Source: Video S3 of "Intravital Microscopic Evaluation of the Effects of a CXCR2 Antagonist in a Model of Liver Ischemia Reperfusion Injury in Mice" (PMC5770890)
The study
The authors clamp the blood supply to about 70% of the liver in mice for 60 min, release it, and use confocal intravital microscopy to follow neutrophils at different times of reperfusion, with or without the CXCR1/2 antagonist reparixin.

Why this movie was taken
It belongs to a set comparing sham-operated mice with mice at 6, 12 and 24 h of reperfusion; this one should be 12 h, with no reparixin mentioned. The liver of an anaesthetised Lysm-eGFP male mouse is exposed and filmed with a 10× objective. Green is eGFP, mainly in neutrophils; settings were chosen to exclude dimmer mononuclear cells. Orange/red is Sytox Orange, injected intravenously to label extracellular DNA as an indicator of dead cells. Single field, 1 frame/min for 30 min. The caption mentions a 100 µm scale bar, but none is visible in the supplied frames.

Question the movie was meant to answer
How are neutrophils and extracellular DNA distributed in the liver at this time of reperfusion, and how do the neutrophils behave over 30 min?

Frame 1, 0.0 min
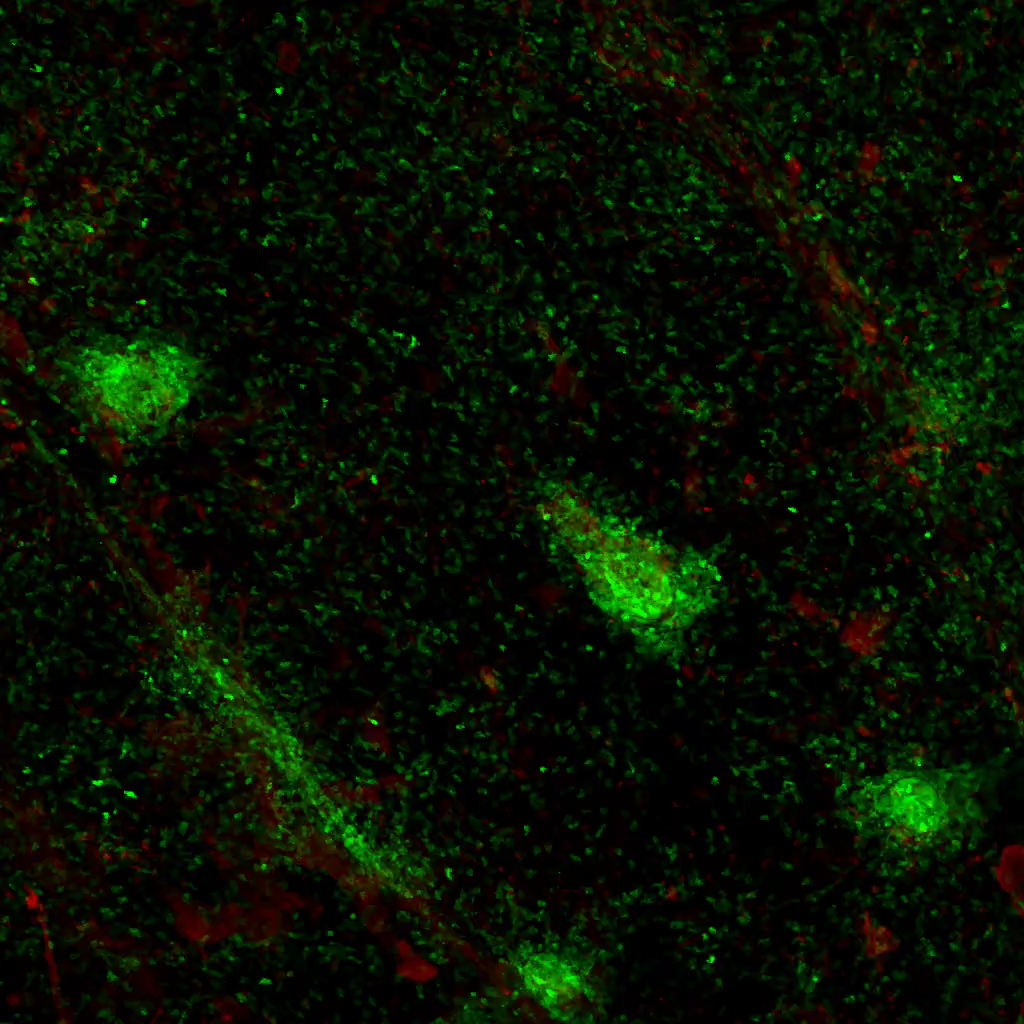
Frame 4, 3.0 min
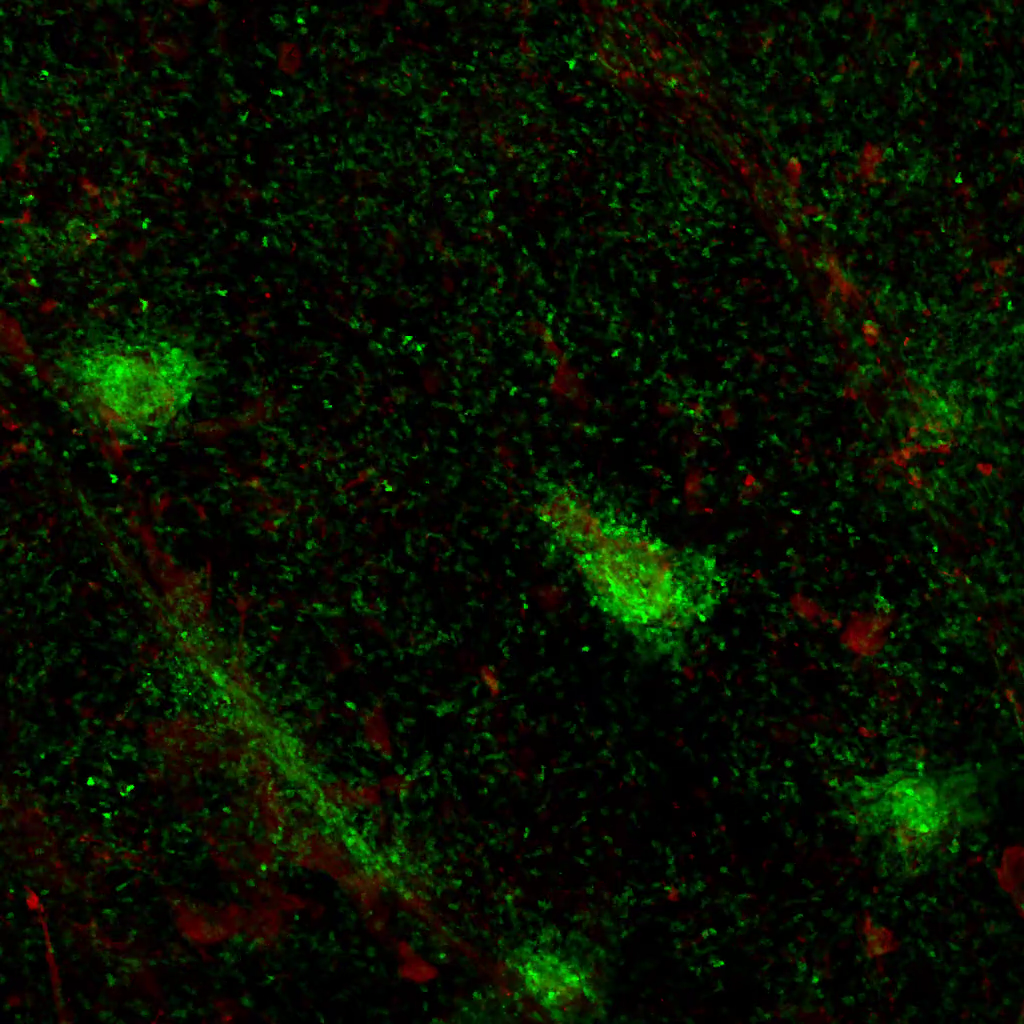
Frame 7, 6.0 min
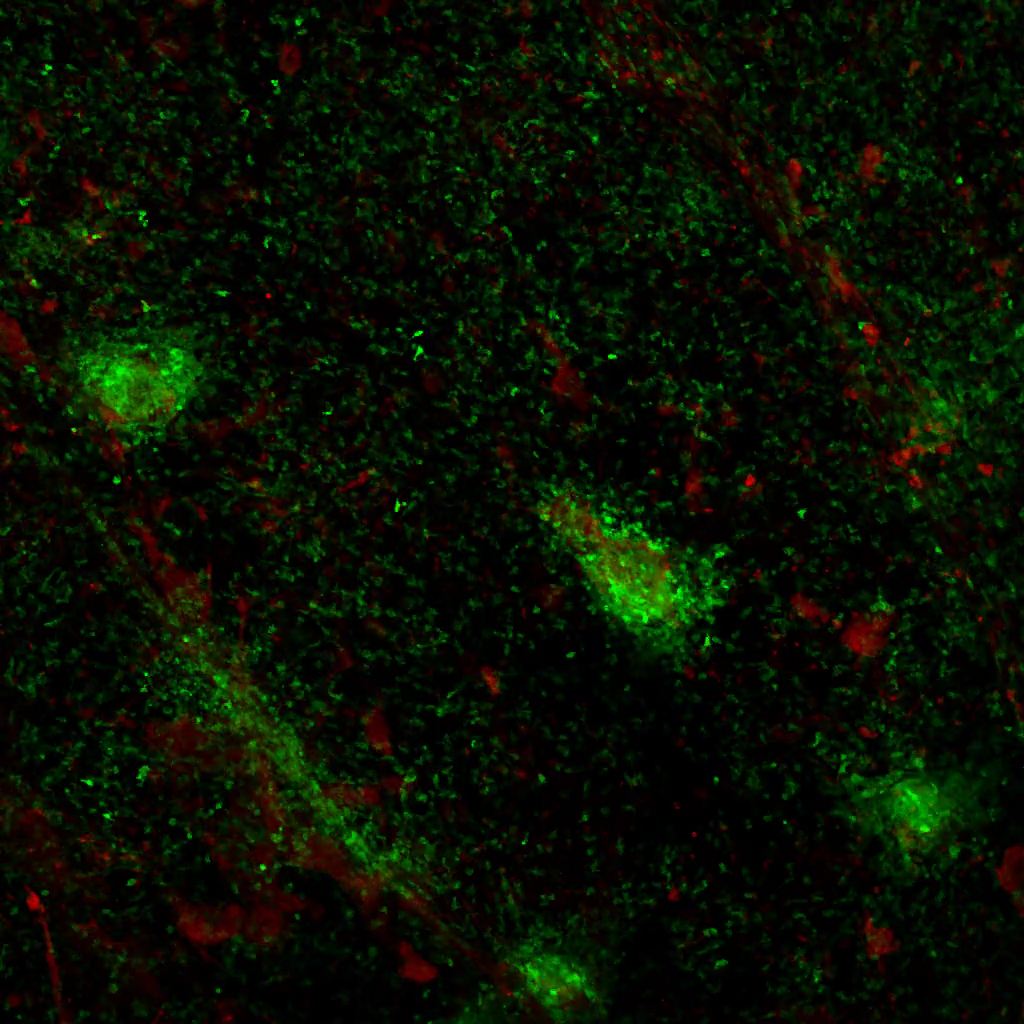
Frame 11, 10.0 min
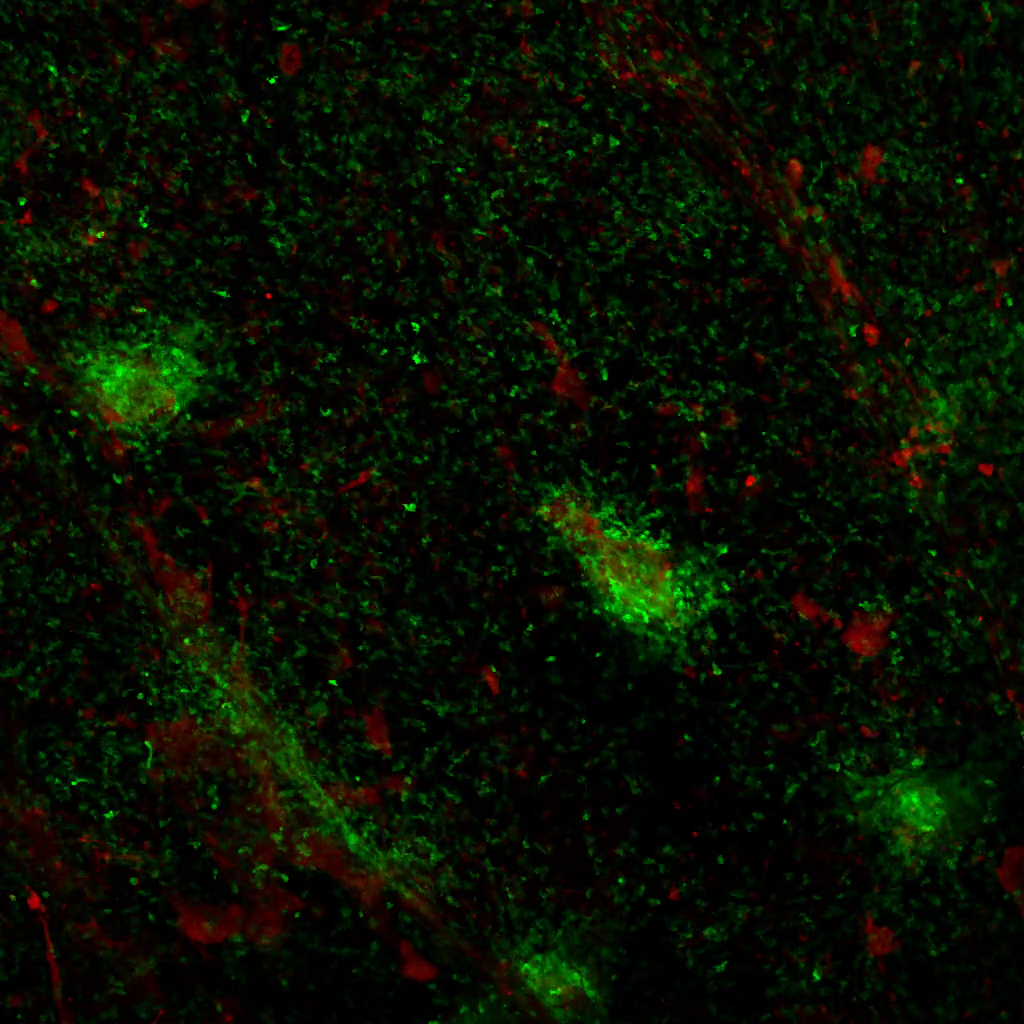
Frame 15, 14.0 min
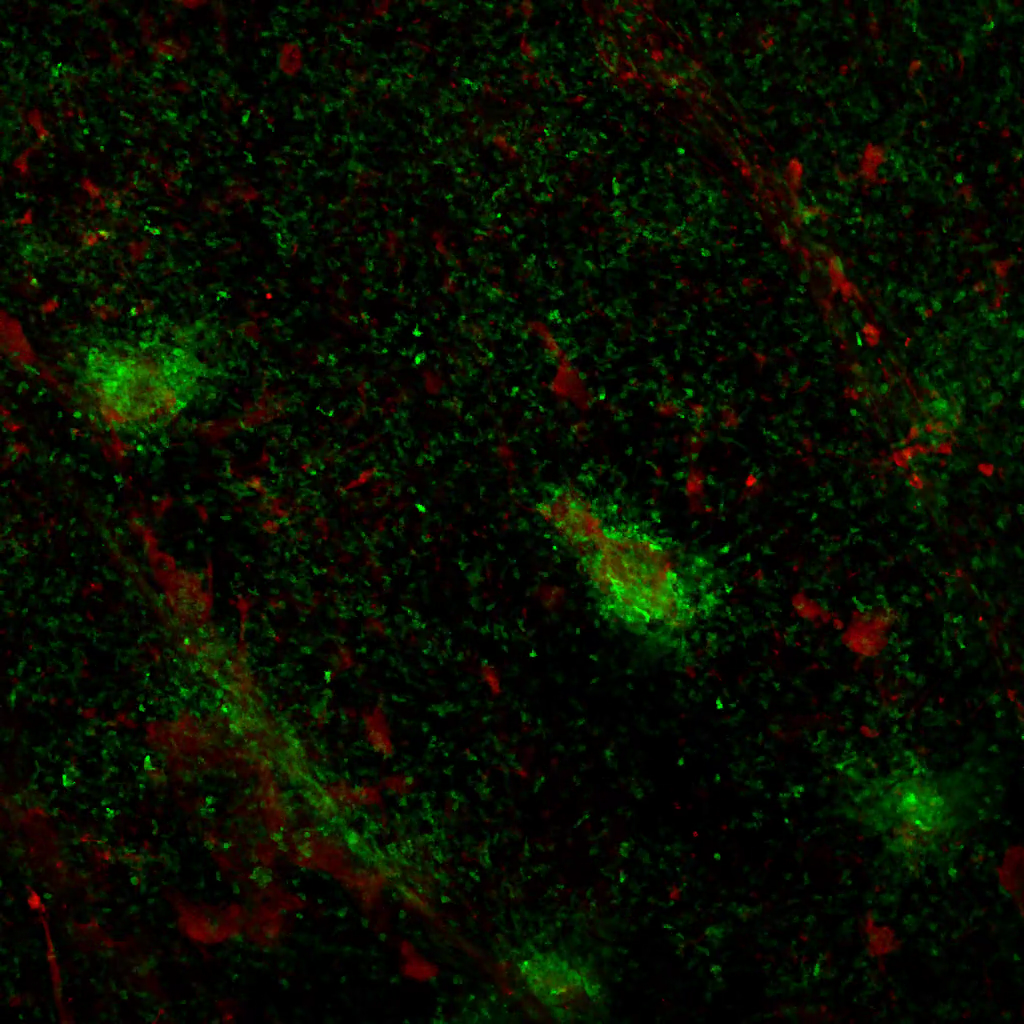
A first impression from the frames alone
Two parallel vessel-like tracks respond in opposite ways: one is packed with neutrophils, the other marked by exposed DNA with few neutrophils. Seen: throughout the movie the first band is dense in eGFP, with Sytox mainly flanking it and at one end. The second track is mainly Sytox streaks and compact bodies, with few neutrophils until its hazy end. The difference survives both the slow dimming and the sudden eGFP rise at 24 min, so a single focal plane is unlikely to explain it. Known: portal and hepatic venules differ in oxygen supply, endothelium and adhesion molecules. Inference: the tracks may be a portal and a hepatic vessel, or vessels at different stages (endothelium dead and no longer able to hold neutrophils versus endothelium still adhesive). The notes describe both tracks but do not draw out this contrast.

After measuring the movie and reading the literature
A neutrophil cluster covers part of one track
In one movie of a mouse liver about 12 h after its blood supply was restored, two elongated tracks both carry exposed DNA, but a stretch of only one is covered by a dense neutrophil cluster (4 of its 9 segments, in 31 of 31 frames), so the pair differs by a patch of cells and is not shown to respond in opposite ways.

Vessel identity, endothelial death and depth could not be tested: the files hold no plasma label, vessel marker or z-stack. What follows concerns one pair of tracks in one field, about 12 h after reperfusion.

The neutrophil half of the claim is real. Green on the first track is 1.80 times its flanks, against 1.17 on the second, and the first is greener in 31 of 31 frames and at every width tried. Bright spots agree. Yet the excess occupies 4 of 9 segments of the first track: 44.0 in the middle 320 pixels and 17.1 in the rest, the same as the second track before its hazy end.

The DNA half does not stand as an opposite. Red exceeds 1.5 times the field mean in 6 of 9 segments of the first track and 7 of 9 of the second; both beat nearly all random strips. Nor is the second track short of neutrophils: green in its core exceeds its flank in 31 of 31 frames.

Some measurements go against me. The second track's core is redder in 31 of 31 frames, though by only 10-14%, and the ranking reverses with wider strips. Its red is better confined (2.71 versus 1.80 times flank). The first track is less red outside its cluster, so part of its DNA may belong to the cluster. Red texture differs twofold, 0.32 versus 0.66: smooth patches against streaks and bodies. The tracks are therefore different, but not opposite.

The simplest reading is a neutrophil cluster lying on or over part of one track, among other dense foci. The paper reports clusters and circles three in this very field, leaving both tracks unmarked. Why this cluster follows the track is untested. Depth is the main rival: red sharpens and green rises unevenly at frames 23-25, probably a refocus, so the unchanged contrast excludes only a small depth effect.

None of three other movies repeats it. Sham and 6 h have no comparable tracks. At 24 h one edge band is green in 8 of 8 segments and red in 7 of 8, which speaks weakly against a rule that DNA-marked tracks lack neutrophils.

Venular leukocyte adhesion after liver ischemia (PMC9808741) and injury-directed neutrophil zonation (PMC12971471) are known. What remains new is an unexplained difference between two tracks in one animal. The observation is partly confirmed; the vessel-class and dead-endothelium interpretation is not supported.

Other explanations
(1) Depth or section (lumen or perivascular space of one, wall or capsule of the other): about 0.2. For: one plane, with slow loss of red sharpness then apparent refocus; green streaks run along upper track 2 (alignment 0.45, 0.28 vs about 0 in flanks). Against: contrast kept in 31 of 31 frames, but over a probably small depth change. (2) Portal versus hepatic venule: about 0.1. For: the two differ in red texture and green. Against: no marker or flow; one pair; green excess in only 4 of 9 segments of track 1; 24 h band carries both signals. (3) Dead endothelium in track 2 unable to hold neutrophils: about 0.05. For: red bodies and streaks. Against: track 1 also red in 6 of 9 segments; track 2 not depleted; Sytox does not name the cell, and streaks may be fibres or autofluorescence.

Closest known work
Nearest opened: PMC5770890 (source): same field, clusters and DNA reported; the comparison between tracks is not. PMC12971471 (passages read): review stating that neutrophils gather in necrotic or pericentral zones, including ischemia-reperfusion, and are relatively periportal at rest; same position-dependent accumulation, no paired-vessel DNA contrast. PMC9808741 (passages read): adherent leukocytes in postsinusoidal venules rise from 14 to 241 per mm2 after liver I/R; same venular accumulation, earlier reperfusion, no DNA stain. PMC6315354 (passages read): neutrophils and Sytox imaged together in drug-injured liver; different injury. PMC4389265 (abstract only): neutrophil DNA traps anchored to liver vessel walls in infection; traps were not identified here. Left as new: only the unexplained difference between these two tracks in one field.

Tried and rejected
Drift: 3 px or less. Red-green bleed-through: pixel correlation 0.17 in the track 1 region, 0.10 in track 2. Chance strips: red excess in both tracks (0.6%, 0 of 500); green excess clear in track 1 (3.4%), not in track 2 (30%); but with bright foci excluded, track 2 green also exceeds all 500 strips, so 'exactly background' was too strong and is dropped. Width: green ranking stable at 15-80 px, red ranking reverses beyond 30 px. Red alignment too variable to classify tracks. The left focus contaminates the first track 1 flank (green 81.6). Flow cannot be read at 1 frame/min; no scale bar, so lengths are in pixels. Searches for portal versus hepatic venule retention gave no direct match; limited evidence of absence.

